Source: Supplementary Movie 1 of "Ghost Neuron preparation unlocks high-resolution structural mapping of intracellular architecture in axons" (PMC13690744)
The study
The authors grow pieces of embryonic (E15.5) mouse thalamus, which send out long axons, and develop a preparation in which neurons are put briefly in diluted (hypotonic) medium to raise membrane tension, then blotted and frozen for cryo-EM.

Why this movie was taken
To choose the dilution, living explants on glass dishes (8-9 days in culture) were filmed by light microscopy before and after the medium was diluted. No blotting or freezing is involved here. Green is MemGlow 488, a plasma membrane dye; grey is DIC (transmitted light). Each row pairs normal culture medium (320 mOsm, left two panels) with diluted medium (right two panels): A, 240 mOsm; B, 160 mOsm; C, 80 mOsm. Only row A is present in the first frame; all three rows are present in the last. Clocks in seconds are printed on the DIC panels, reaching 300 s on the left and about 600 s on the right. Scale bars 20 µm.

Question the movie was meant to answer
Does the shape of the axons change over about 10 min in diluted medium, and does any change depend on the dilution?

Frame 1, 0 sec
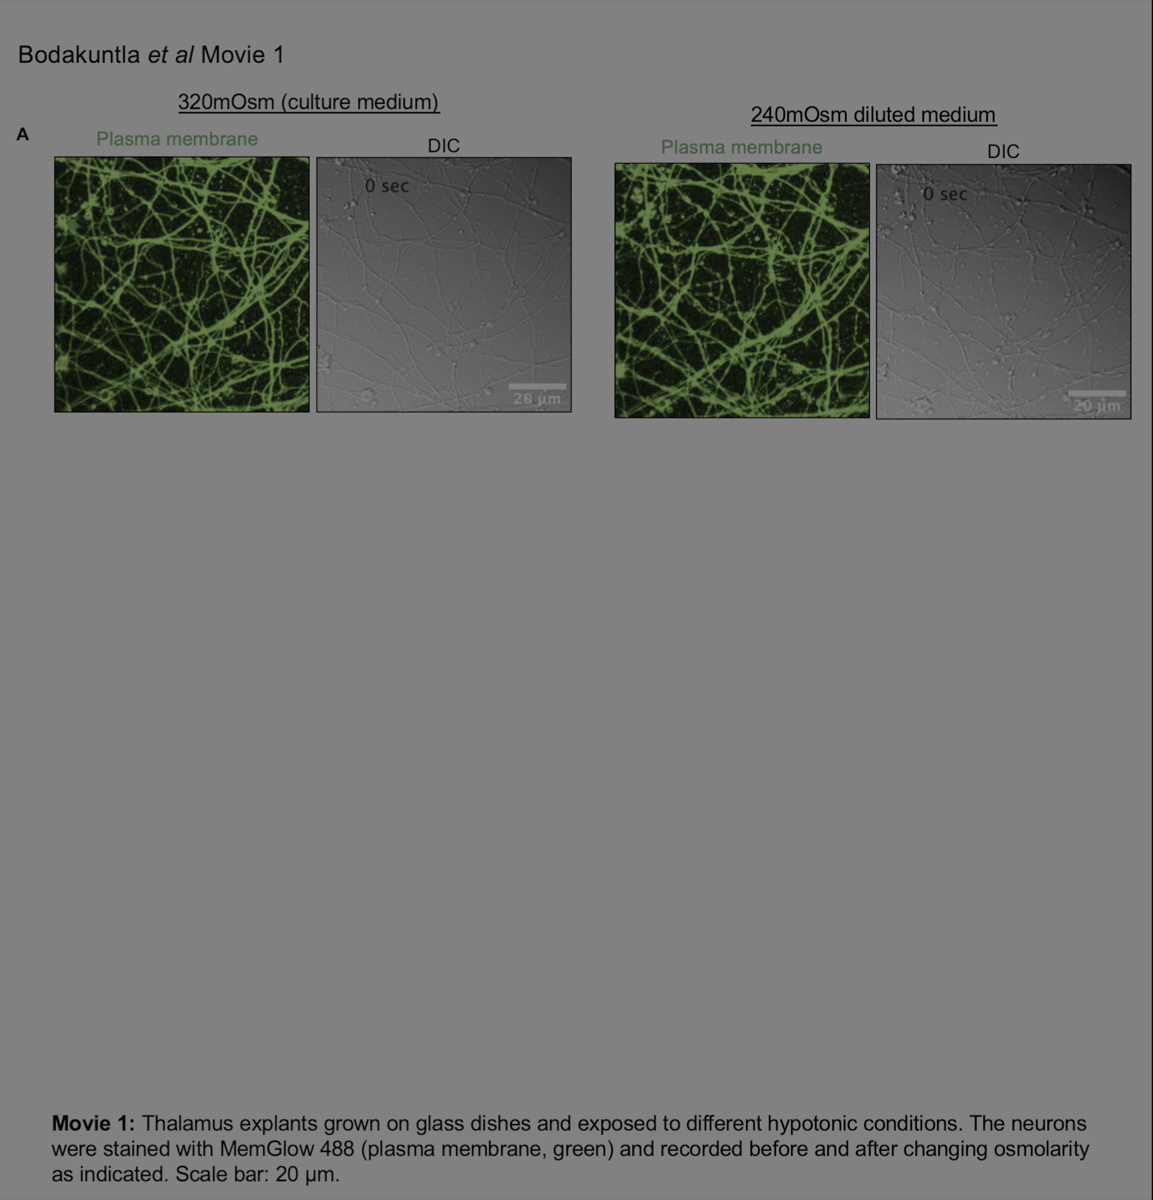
Thalamic axons, grown out of the explant over 8-9 days, form a crossing meshwork of thick bundles and fine single fibres. Each axon is a long membrane tube around microtubules and neurofilaments, braced under the membrane by a spectrin-actin lattice. Normally its cytoplasm is in osmotic balance with the medium, and membrane tension and cytoskeleton together hold the tube's calibre. Diluting the medium draws water in. The axon can swell, which unfolds slack membrane and then raises tension, or, as known from other neurons, round up into beads joined by thin necks, because a tense tube lowers its surface energy that way. The experiment asks how much dilution does this, and how fast.

In 320 mOsm medium, MemGlow outlines mostly continuous, fairly smooth axons with scattered swellings that are probably ordinary varicosities or debris, so the network looks intact at the start. The 240 mOsm view shows recognisably the same bundles, still in place and unbroken, but several fine axons are already beaded in membrane dye and DIC. DIC also shows spindle-shaped swellings along axons inside the bundles, and about four times as many small bumps overall as in 320 mOsm. Beading therefore began before this clock's zero, probably during the medium change. Water entry is the likely cause, but flow is another: in cultured hippocampal axons, a jet of unchanged buffer alone raises varicosities within seconds (PMC7886671). The stronger dilutions are not yet shown.

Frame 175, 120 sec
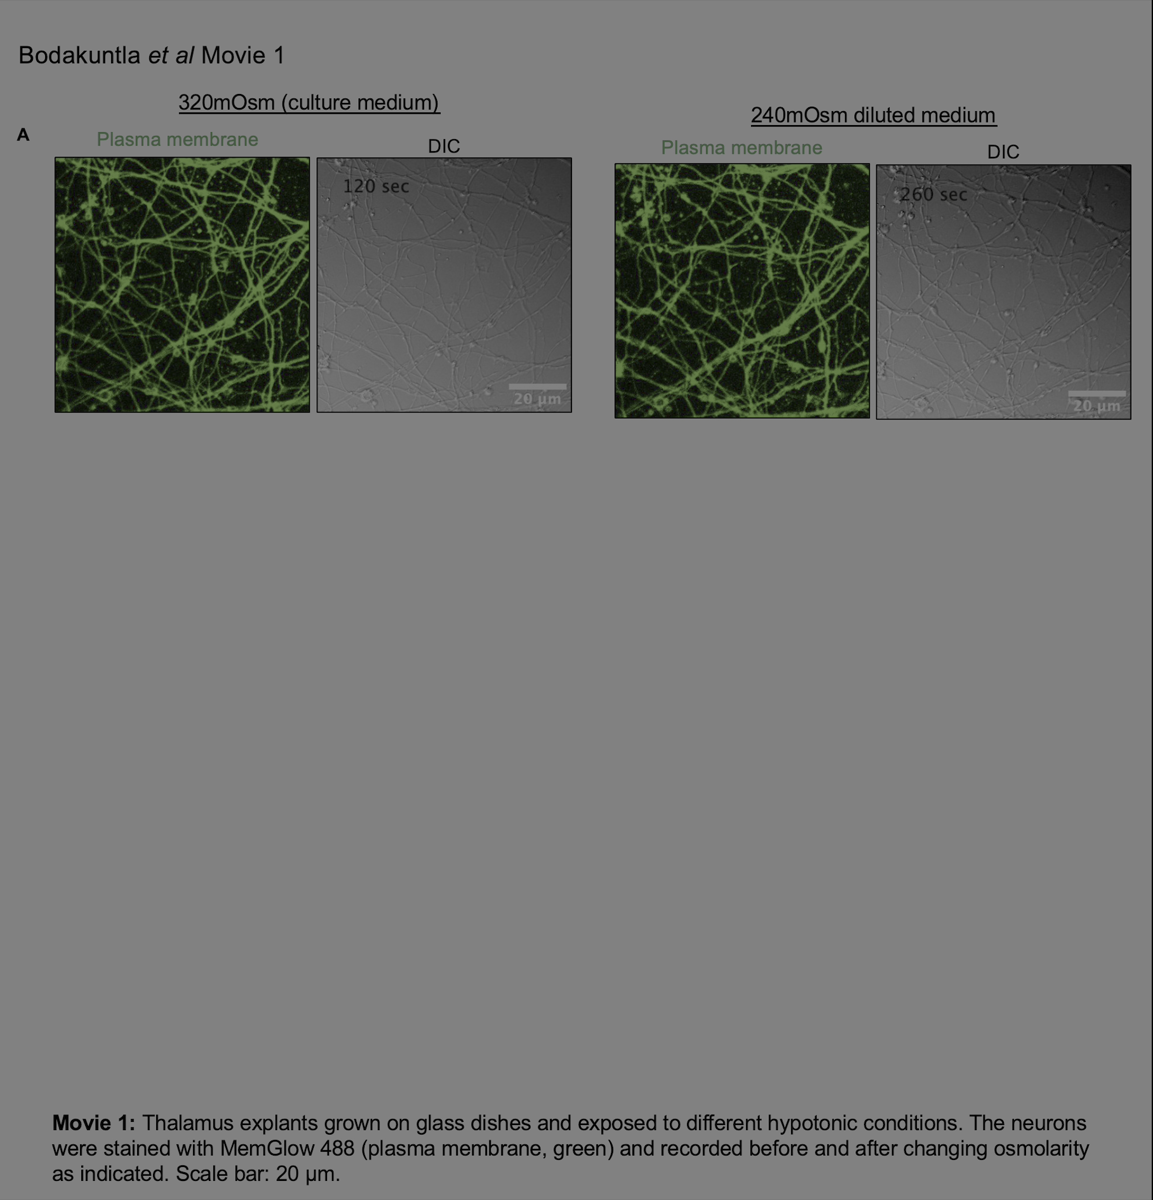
At 240 mOsm, the thalamic axons are relaxing from a mild beading, but slowly and only in part. Beads still stand out along fine side branches at 160 s, and by 260 s some of these branches run smoother in both MemGlow and DIC. Small bumps in DIC fall by only about a tenth over the first 200 s and stay more than three times as common as in 320 mOsm. One axon does the opposite: a bulb swells on it by 40 s and is about 4 µm wide at 260 s. A neighbouring axon pushes out a thin, filopodium-like process over the same minutes, so these axons are still active. Bundles and crossings stay in place and unbroken.

A change over minutes fits axons that shed volume after fast water entry. In other cells, swelling opens volume-regulated anion channels, and K+, Cl− and organic solutes leave with water (PMC9399500). Membrane added from internal stores and the elastic cytoskeleton could also restore calibre, and so could recovery from the flow of the medium change. The movie cannot separate these. Axons in 320 mOsm medium keep their shape through 120 s, so imaging alone does not bead them.

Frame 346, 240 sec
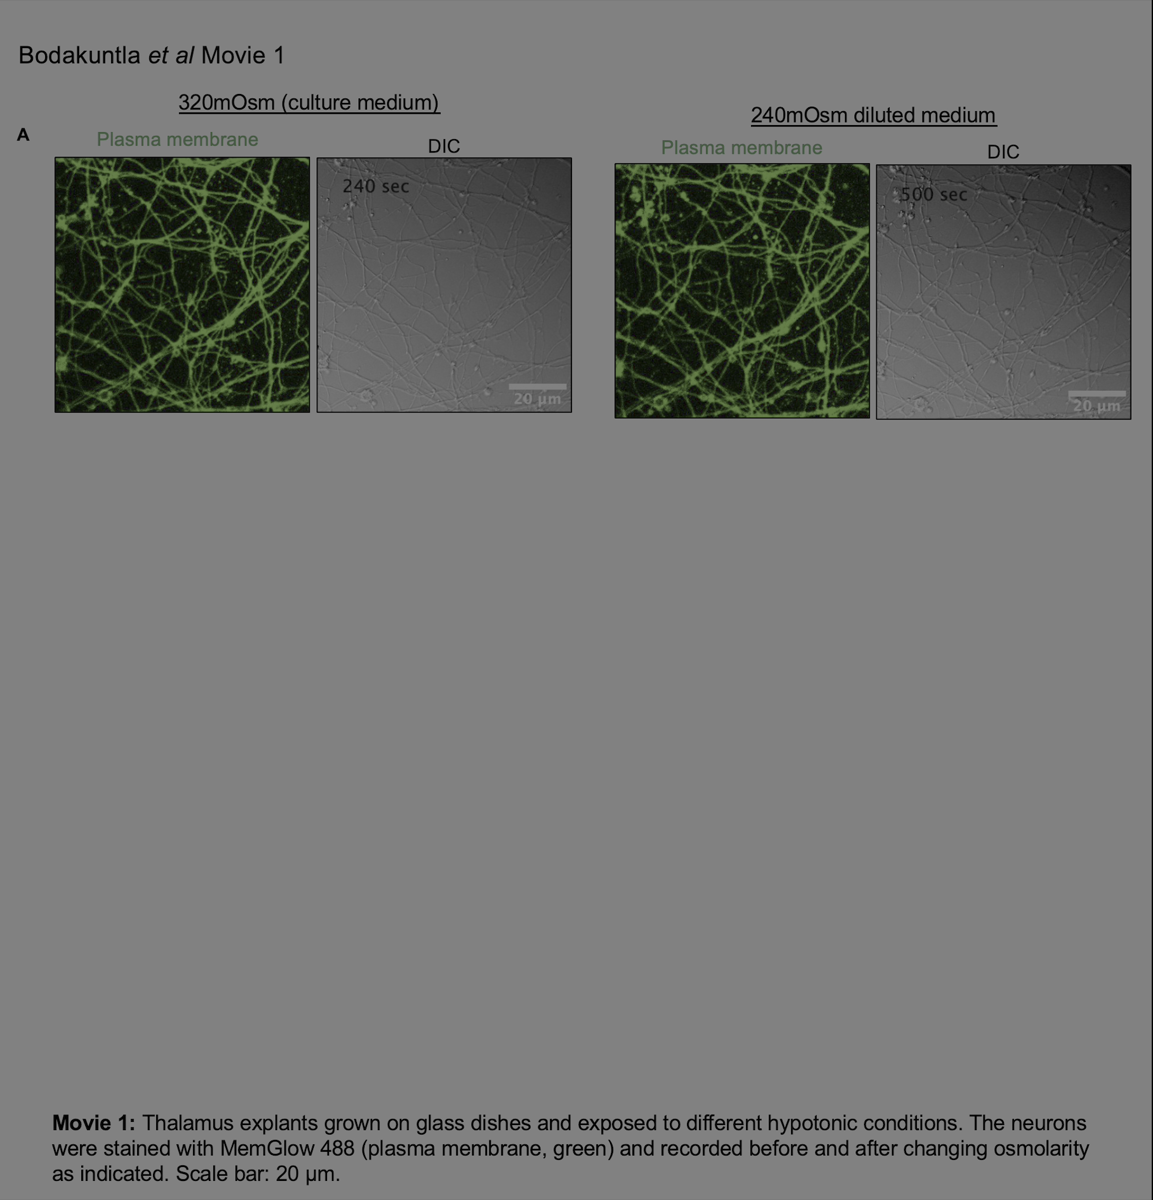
The thalamic axons in 240 mOsm medium finish most of their smoothing soon after 260 s and then settle. Fine branches lose more of their beads up to about 300 to 400 s, after which the number of small swellings in DIC stays level to 500 s, still about three times that in 320 mOsm. The bulb on one axon keeps its width of about 4 µm, and spindle swellings remain inside some bundles. Bundles and crossings hold their places, and no later wave of beading appears. Axons in 320 mOsm medium are equally steady from 120 to 240 s.

Stable shape need not mean restored volume, so the earlier idea that the axons shed water remains only a possibility. A tube of fixed length that swelled fully at this dilution would gain about a third in volume but only about 15% in diameter, too little to judge in such thin axons here. Bare lipid bilayers tear when stretched by only a few percent, so such swelling would need spare membrane from folds or internal stores. Membrane reserve and cytoskeleton are probably enough to return many tubes, but not every segment, to a smooth shape at this mild dilution.

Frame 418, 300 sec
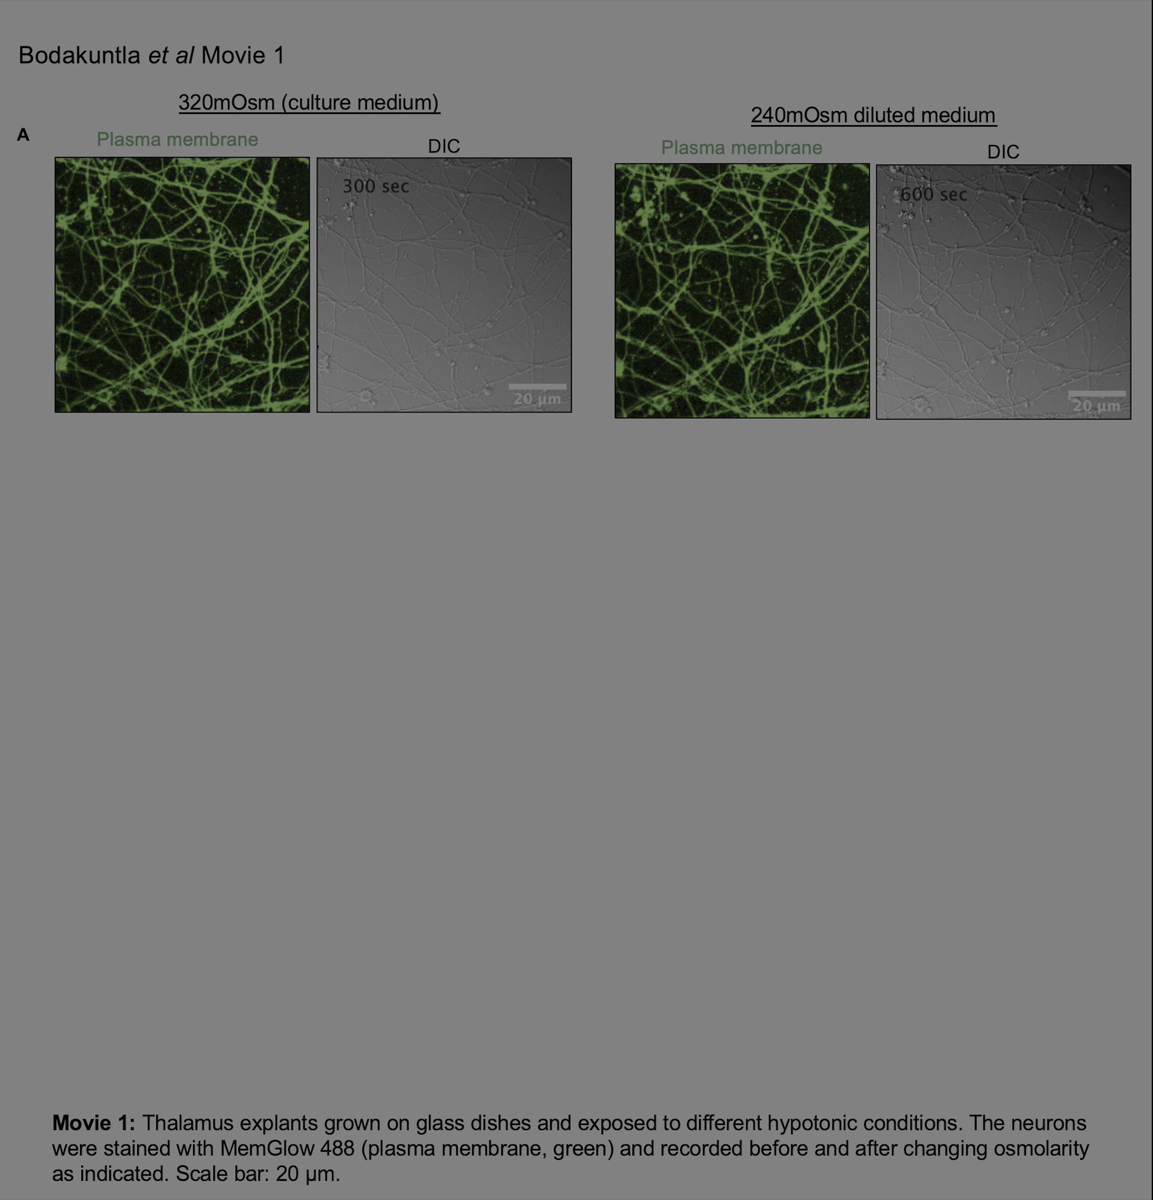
The thalamic axons finish ten minutes in 240 mOsm medium with no further clear change in shape. From 500 to 600 s most fibres are continuous in MemGlow and DIC, and the bundles keep the same paths and crossings they have in 320 mOsm medium, which is equally steady to 300 s. Recovery is incomplete, though: small swellings are still about three times as common in DIC as before dilution, and one axon keeps its bulb. This dilution therefore causes no visible breakage, and leaves a mild, scattered beading rather than a restored outline.

MemGlow shows where the membrane is, not how tense it is, so tension could still be raised while membrane reserve and cytoskeleton hold most tubes in shape. Stronger dilution should test that reserve. Axons of fixed length that swelled fully, without losing solute, would need about 40% more membrane area at 160 mOsm and twice the area at 80 mOsm, so beading would be more likely there.

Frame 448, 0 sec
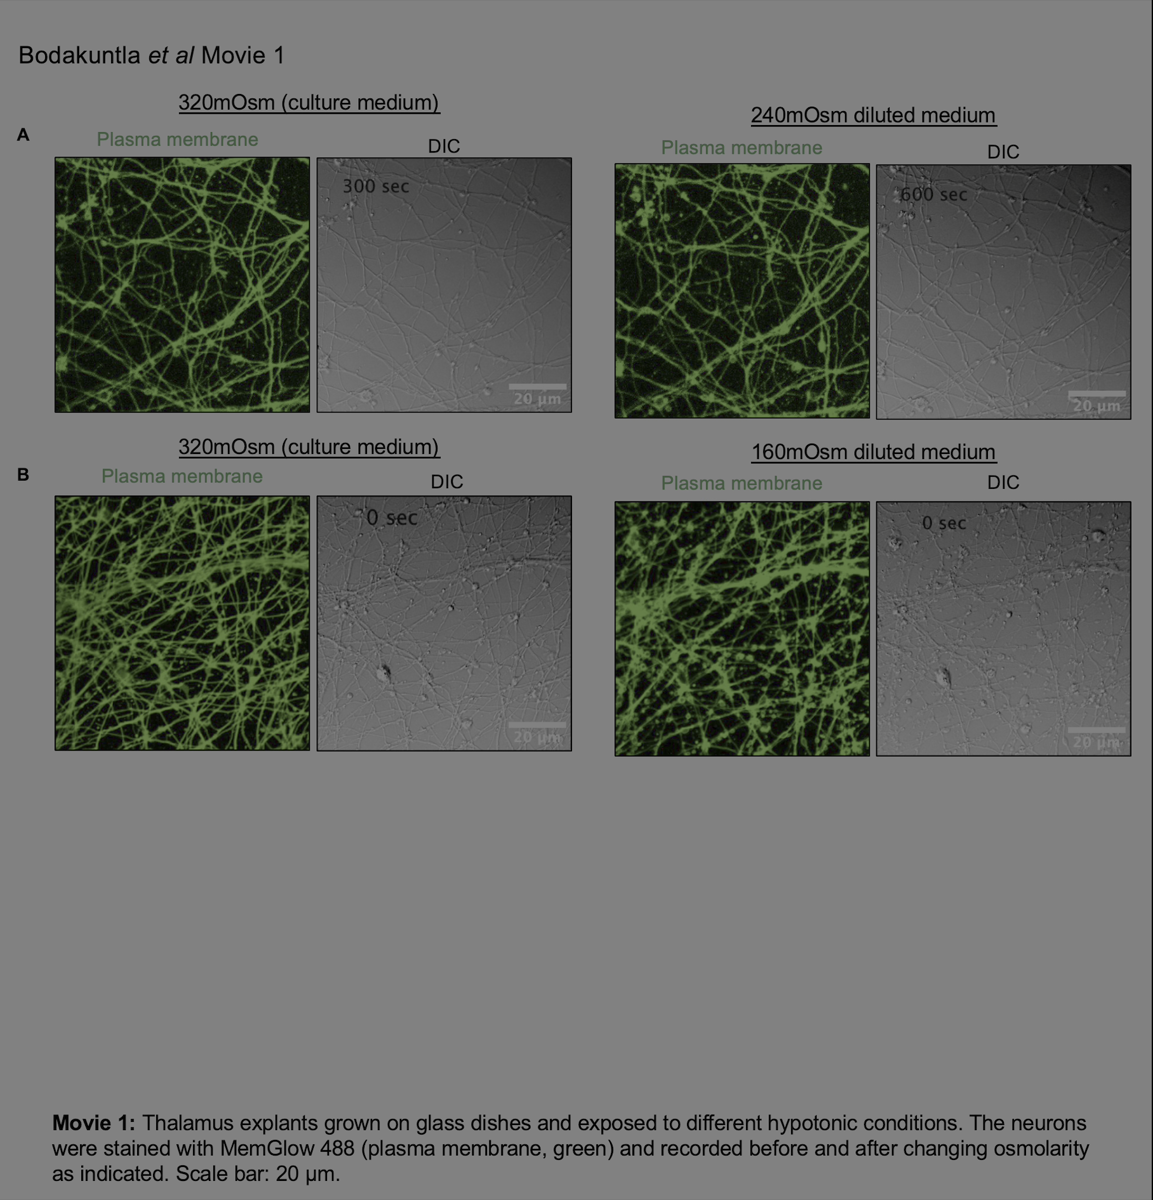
Thalamic axons in 160 mOsm medium are already beaded when this clock starts, a clearly stronger response than at 240 mOsm. This is a second, denser field. In 320 mOsm its fibres are mostly continuous tubes with some swellings, but after dilution many of the same fine axons carry rounded beads, roughly 2 µm across, linked by thin stretches. The beads appear in both MemGlow and DIC, so focus alone is unlikely to explain them. They must have formed before the first diluted frame, so their onset is not recorded.

Water probably entered faster than the axons could shed solute or add membrane. A sphere holds more volume per area of membrane than a thin tube, so a taut axon can fit its extra water by beading. The thick bundle keeps its course, perhaps because tightly packed axons support one another. The fibres seem largely connected, so this looks like reshaping rather than fragmentation. The test now is whether the beads relax, as they seemed to at 240 mOsm.

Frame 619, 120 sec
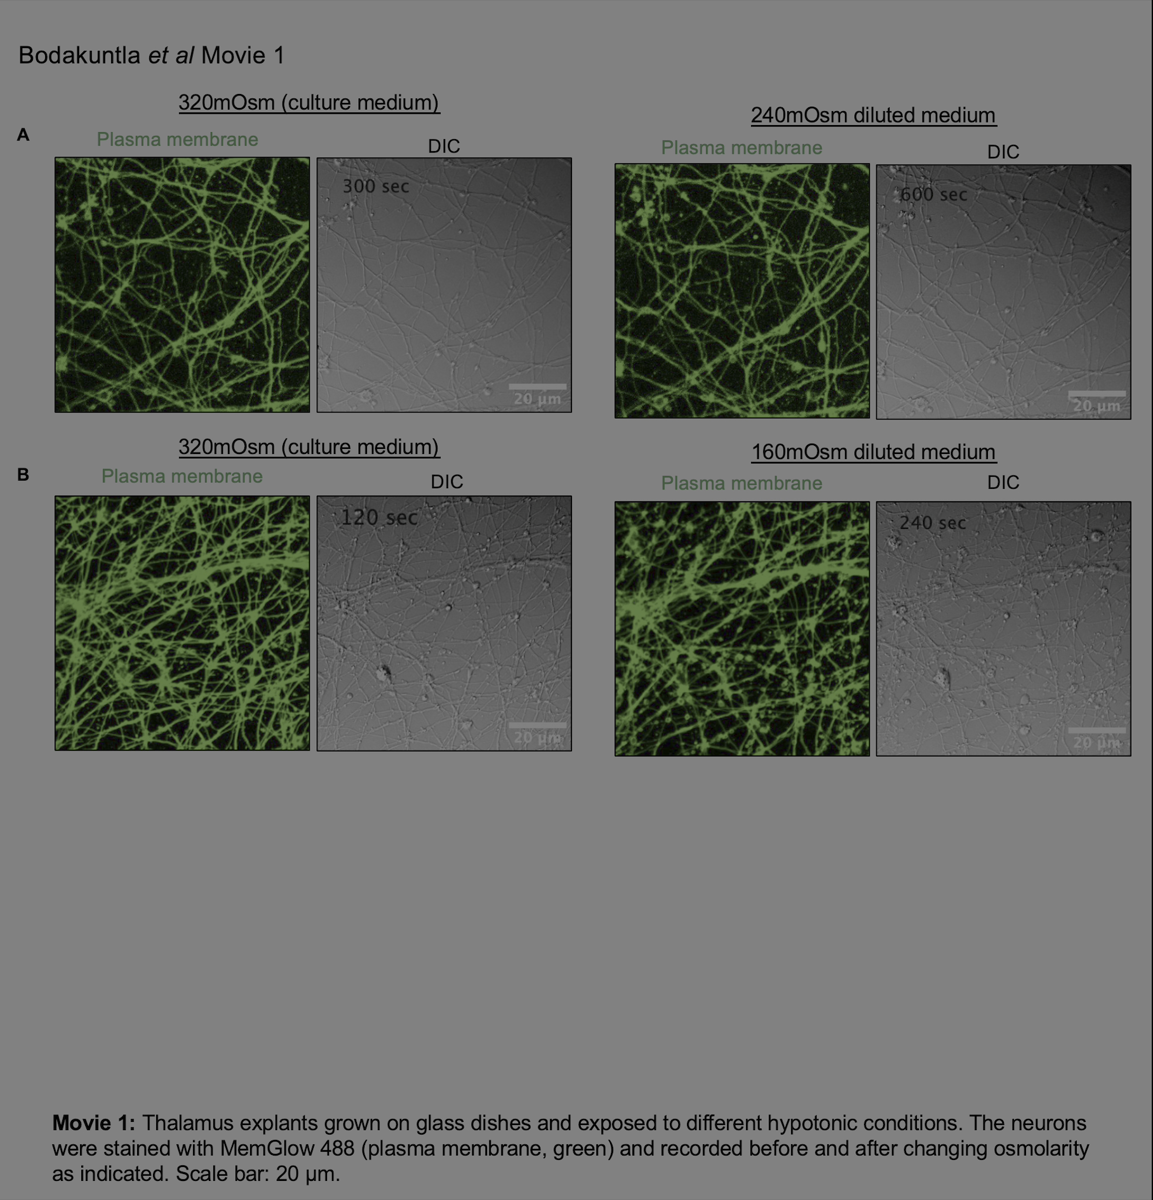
The thalamic axons in 160 mOsm medium keep their beaded shape through 240 s, with at most a slight relaxation. A few fine axons become smoother or easier to follow in DIC, but most beads stay where they were, and the beaded share of the membrane signal falls by only about 5%, remaining nearly twice that in 320 mOsm. The slow smoothing seen at 240 mOsm is therefore almost absent here. The thick bundle and crossings keep their places, which supports reshaping of connected tubes rather than fragmentation.

Membrane tension alone could not hold back this water: halving the osmolarity initially creates a pressure of about 4 atmospheres, roughly twenty times what a bare membrane tube 1 µm wide could bear before tearing. The axons must therefore swell, lose solute, or both. Ion loss, or membrane added from internal stores, could let beads drain back into their necks, but neither restores a smooth tube within these minutes. The beads may sit where the cytoskeleton is weaker.

Axons in 320 mOsm stay unbeaded to 120 s, although their MemGlow outlines thicken, probably through focus drift.

